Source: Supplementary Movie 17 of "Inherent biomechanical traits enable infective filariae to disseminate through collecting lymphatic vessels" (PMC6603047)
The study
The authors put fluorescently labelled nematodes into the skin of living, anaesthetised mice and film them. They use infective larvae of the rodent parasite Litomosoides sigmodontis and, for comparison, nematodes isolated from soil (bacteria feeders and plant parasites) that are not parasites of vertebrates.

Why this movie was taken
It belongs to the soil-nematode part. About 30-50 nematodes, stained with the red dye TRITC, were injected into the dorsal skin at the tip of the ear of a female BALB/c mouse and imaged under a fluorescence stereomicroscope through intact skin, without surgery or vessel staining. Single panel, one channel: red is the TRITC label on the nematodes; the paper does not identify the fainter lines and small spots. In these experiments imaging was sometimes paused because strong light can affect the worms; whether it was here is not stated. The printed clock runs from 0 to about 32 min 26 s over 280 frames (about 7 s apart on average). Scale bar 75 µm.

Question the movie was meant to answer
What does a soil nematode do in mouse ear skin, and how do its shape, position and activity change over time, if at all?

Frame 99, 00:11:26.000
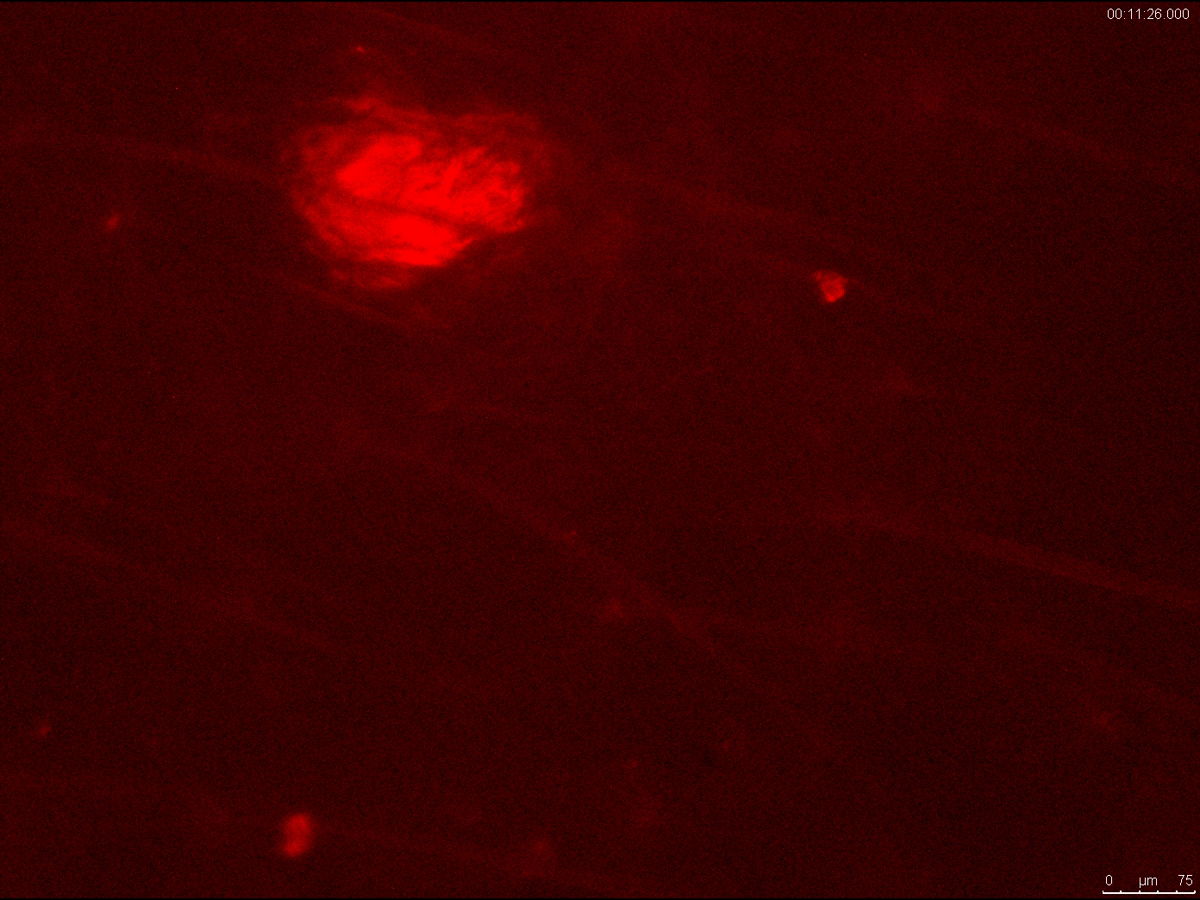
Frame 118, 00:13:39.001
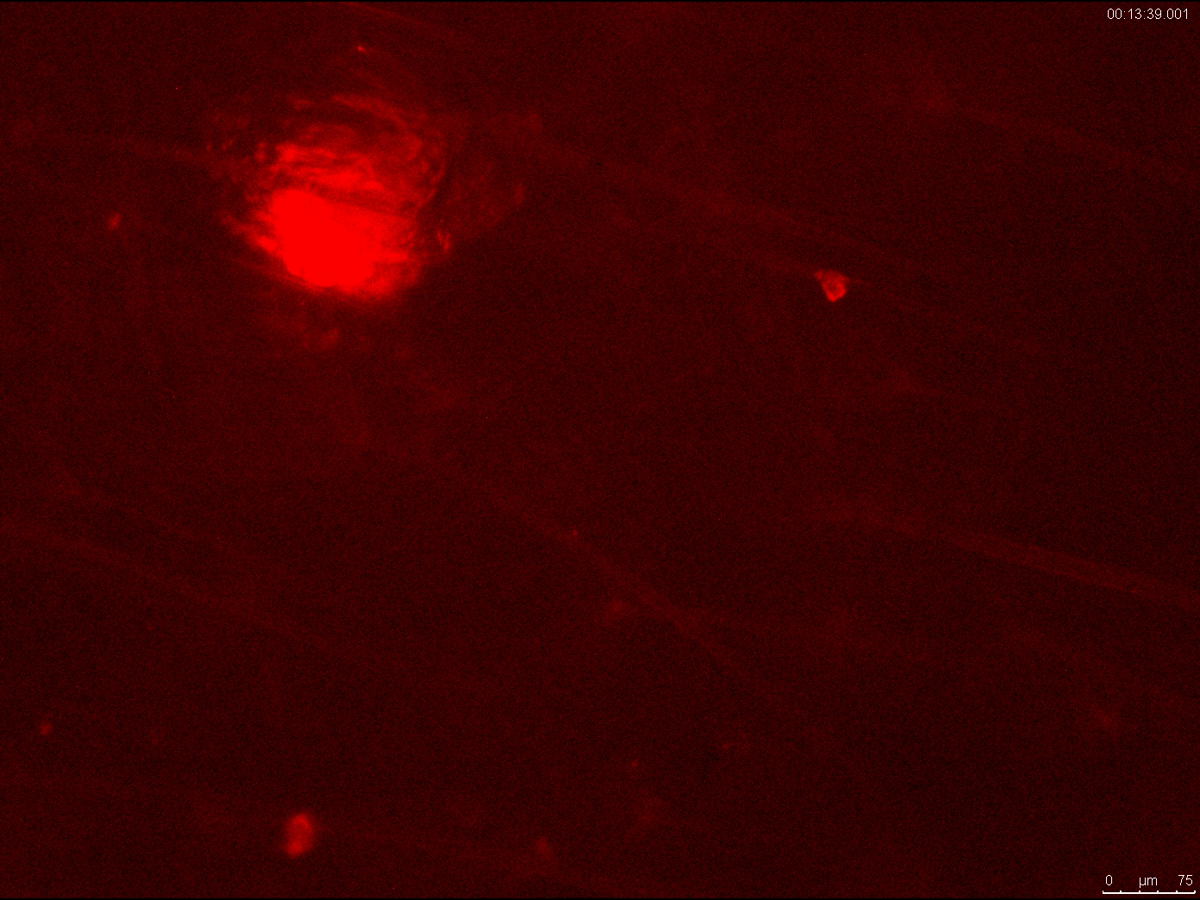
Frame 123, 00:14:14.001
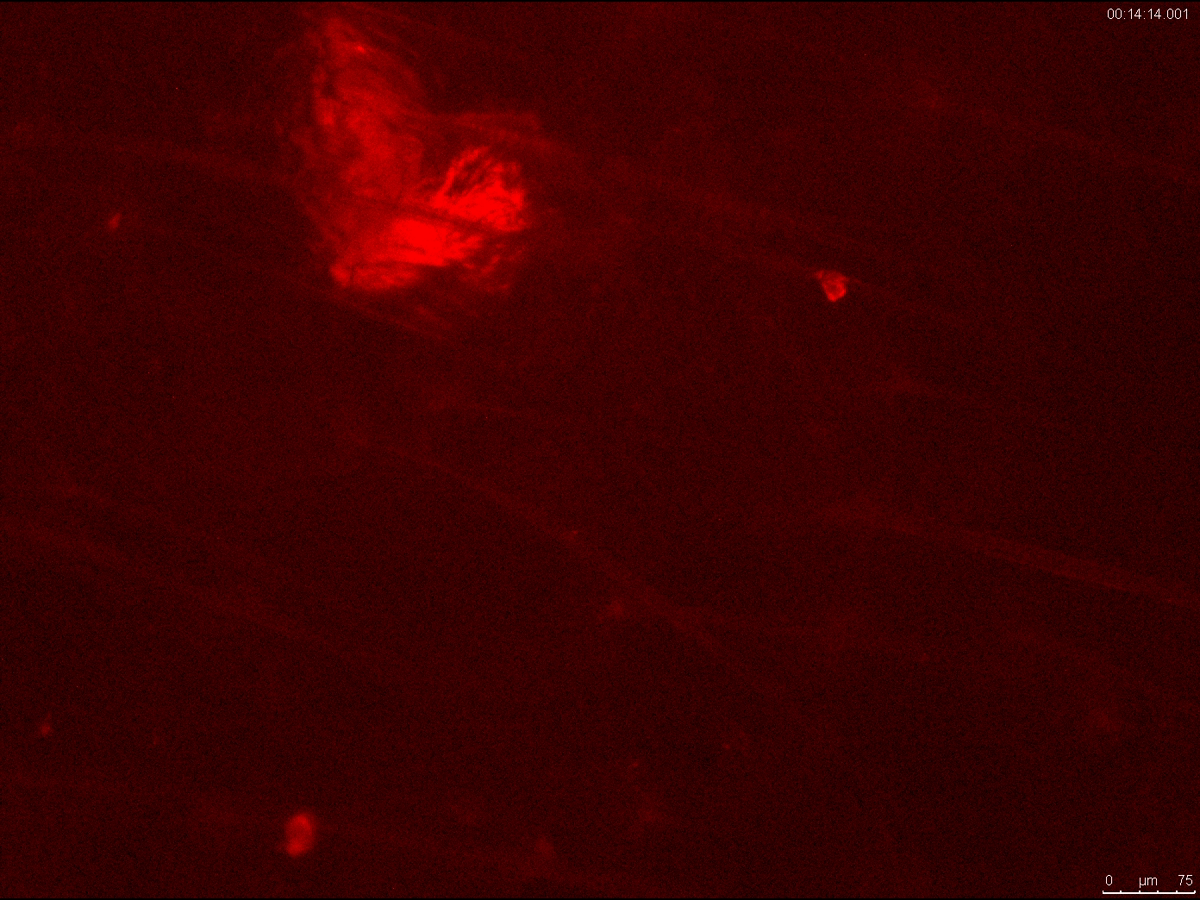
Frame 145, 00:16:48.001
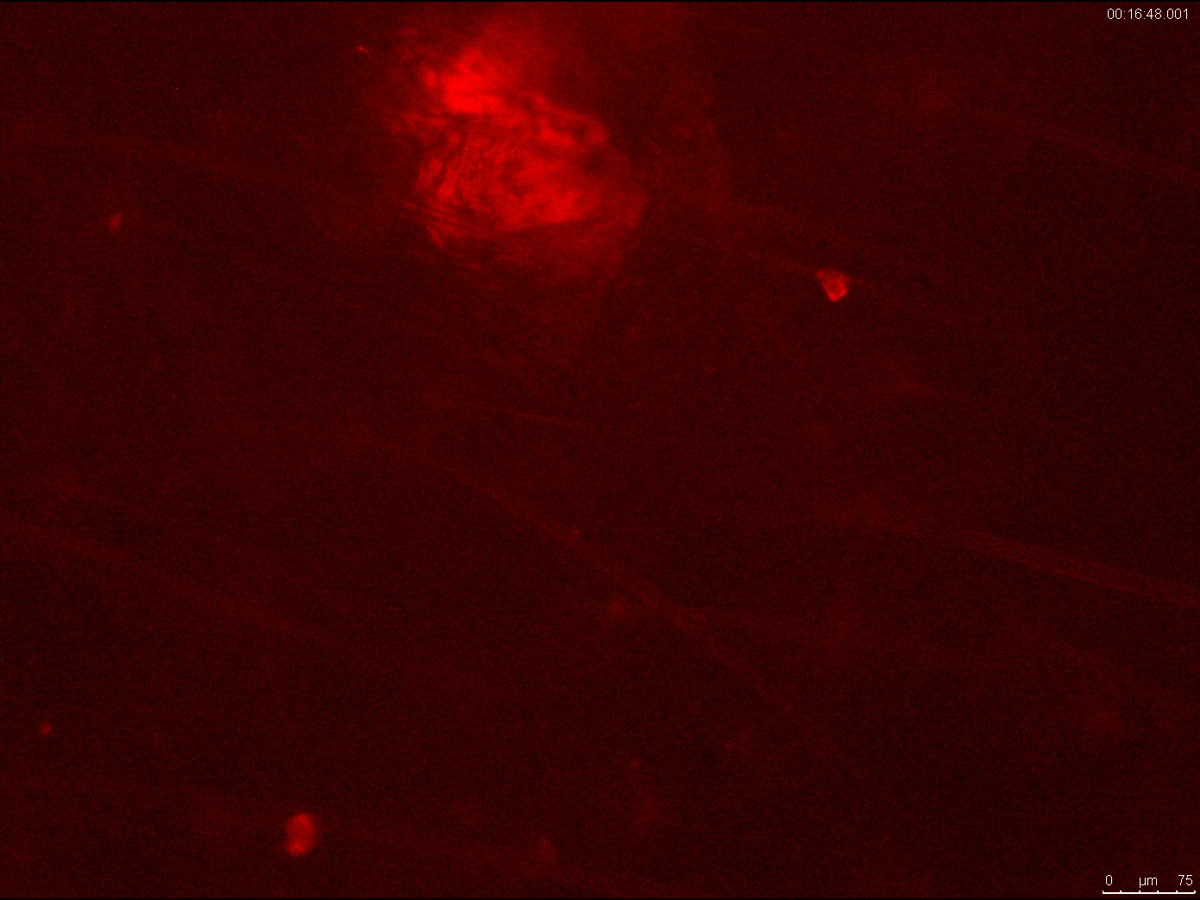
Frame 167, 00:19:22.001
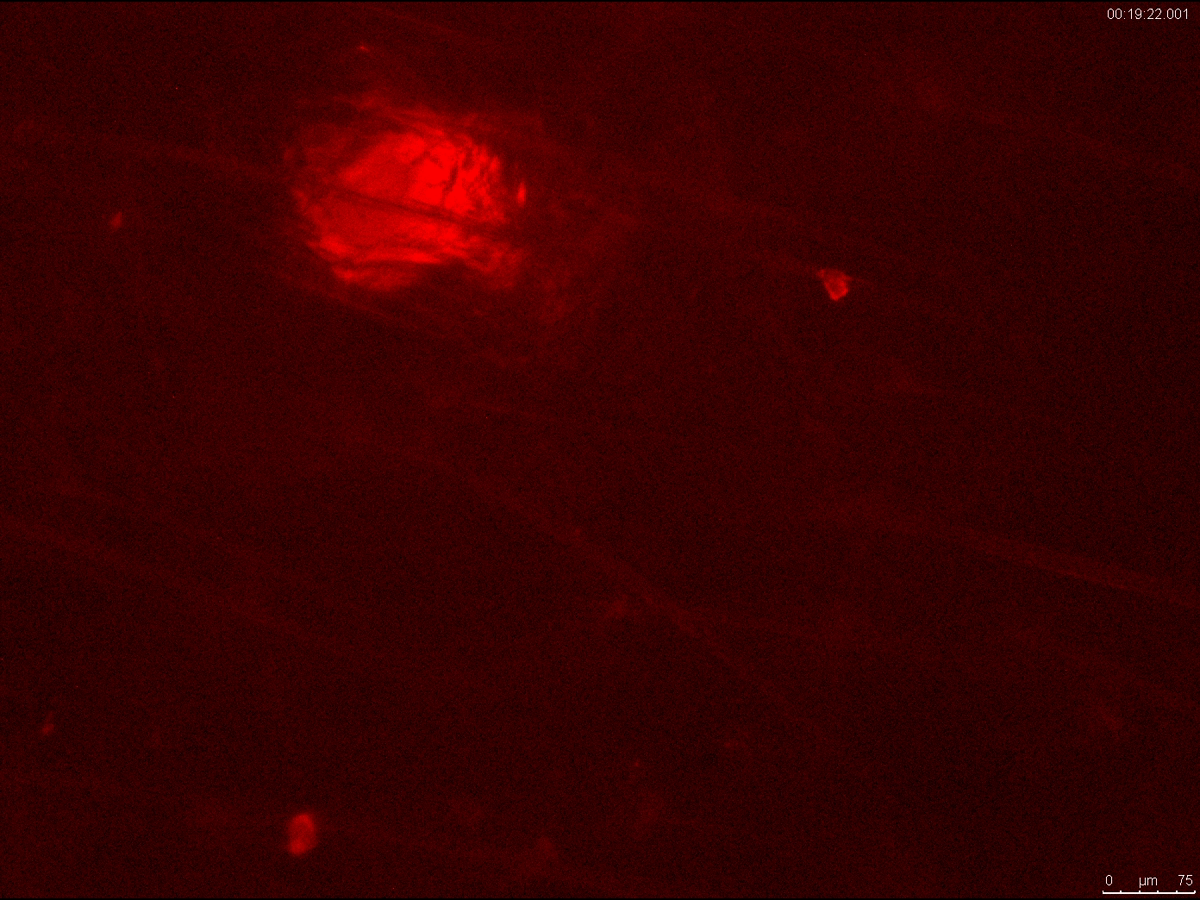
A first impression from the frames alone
The worm returns again and again to one coil site and refills nearly the same outline. Seen: after excursions toward the field edge and to one side, the worm coils at 11:26, 19:22, 24:23 and 28:28 in outlines that overlap by about 80% or more (earlier notes), and is largely back at 31:30, with the same ragged edge. Inference: it may reuse a cavity it opened or one left by the injection, where turning costs less than parting intact collagen. Alternatively, the outline is partly set by overlying tissue through which the label shows. The background says nothing about site fidelity in a soil worm.

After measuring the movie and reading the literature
Worm keeps folding back over one skin spot
For the last 21 minutes of this one movie, a single soil worm in mouse ear skin stretches out from one spot and folds back into a similar blurred shape, but it never fully leaves the spot and the ragged pattern comes from the skin over it.

Limits first. This is one worm in one movie. The decisive test for a cavity, imaging the collagen, cannot be run here, and simulated refolding was not done. The rotation control used instead also breaks any fixed shading by the skin, so it cannot fully separate a repeated pose from a repeated screen.

The repeat is real but smaller than stated. Of the five named frames, four (99, 167, 210, 245) share an outline, IoU 0.79-0.89. A compact blob rotated in place already gives 0.74 on average; 5 of 6 real pairs exceed its 95th percentile but only 3 its maximum. Low-pass light maps are stronger evidence: all 6 pairs, at 0.968-0.987, exceed the rotated maximum of 0.955, with clear departures between visits. Frame 271 fails. It matches frame 169 instead, so at least two light patterns recur.

Two parts of the claim fail. The worm does not leave: in all 181 frames from 99 on, at least 47% of the outline is covered. It reaches out and folds back, and the fold-back at frames 208-210 contains the two fastest centroid steps of the movie, 55-57 µm per frame. Second, the ragged texture belongs to the skin above: it correlates in place in 5 of 5 pairs of the named frames (0.65-0.81), and when shifted with the worm is lost in 4 of 5; the fifth shift was too small to tell. Against a simple screen, it is near zero in 5 of 10 pairs with other poses.

Repeat folding is not unique to the site. In the first 59 frames, elsewhere, a pose repeats at 0.951 (0.967-0.975 after extra blur); late matches are closer, up to 0.998 after the same blur. Movie 15, the paper's phototoxicity example, is the same field by landmarks and scale. There a worm, probably this one, is coiled about 250 µm from the late site, and no gap is visible there, though a void might not show and the order of filming is unknown. Of five other movies opened, none reproduces the return, and most could not test it.

My reading (about 60%) is a long lag phase: part of the body stays put while the rest probes and folds back under scattering skin. The dwelling is seen; its cause is untested. A cavity remains possible (about 20%), as does a mostly optical repeat (about 15%).

The source paper, the nearest work I opened, already reports constant movement with negligible progress in this movie and voids that trap worms. Fig. 5 tracks a different worm. What is left as new is only the recurrence over one site in one animal. Searches found no direct precedent.

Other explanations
1. Cavity made or found by the worm, about 20%. For: poses recur above the rotation null and fold-back is fast. Against: the only look at the site without the worm over it (Movie 15 part 1, aligned) shows hairs and fine marks crossing it and no visible gap (by eye; a void might be invisible in this channel, and the order of the movies is unknown). The direct tests, collagen imaging or a void-filling dye, cannot be run on these files.
2. Purely optical repeat, a fixed screen over a compact blob, about 15%. For: texture results; a rotated blob already gives IoU 0.74; the null cannot separate shading from pose. Against: extended and folded forms alternate, and the same pixels look different in other poses in 5 of 10 pairs.
3. Injection pocket, about 5%. Pockets in Movies 14 and 18 are crowded; here a single worm moved to the site during filming.
4. Light stress, a possible contributor. Movie 15, the paper's phototoxicity example, is from this field. Median step falls only from 8.5 to 7.2 µm per frame. Cannot be excluded.
5. Drift or duplicated frames: rejected.

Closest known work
Nearest: PMC6603047 (source; opened). Same: soil nematodes in constant movement with long phases of no net progress; voids that trap worms. Left as new: in one worm, a pose map that recurs over one site, with the site never vacated, and the skin-fixed texture.
PMC1177976 (opened): L. sigmodontis larvae filmed in excised mouse subcutaneous tissue for 30 s; undulation, forward and backward progress. No site reuse in passages read.
PMC12350745 (opened): Strongyloides larvae repeat push-puncture-crawl cycles on skin; the aborted attempt resumed at a distinct site. Surface, not dermis.
PMC10205706 and PMC3116815 (abstracts only): sporozoites in skin show confined motility or follow tissue structure; different organism and scale.
PMC6811592 (abstract only): C. elegans burrowing in gel; tunnel reuse not mentioned.

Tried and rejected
Not done: simulated refolding of a worm body, the first reader's own test, because posture cannot be resolved under the scatter; rotation nulls and the early part of the movie stood in for it. Not possible: collagen imaging. First texture script gave no output; rerun on cropped data. First masks had a top-row edge artefact; replaced in a check. Local tissue-deformation tracking was inconclusive, with outliers of 4-12 px where worm light covers or nears the spot. Movie 15 alignment: part 1 clear (r 0.39, at most 0.16 when shifted); part 2 weak (0.16 at zero, 0.20 at a 30 px shift) and resting on two landmarks and scale bars. Fitted scales differ from scale bars by 2% and 4%.

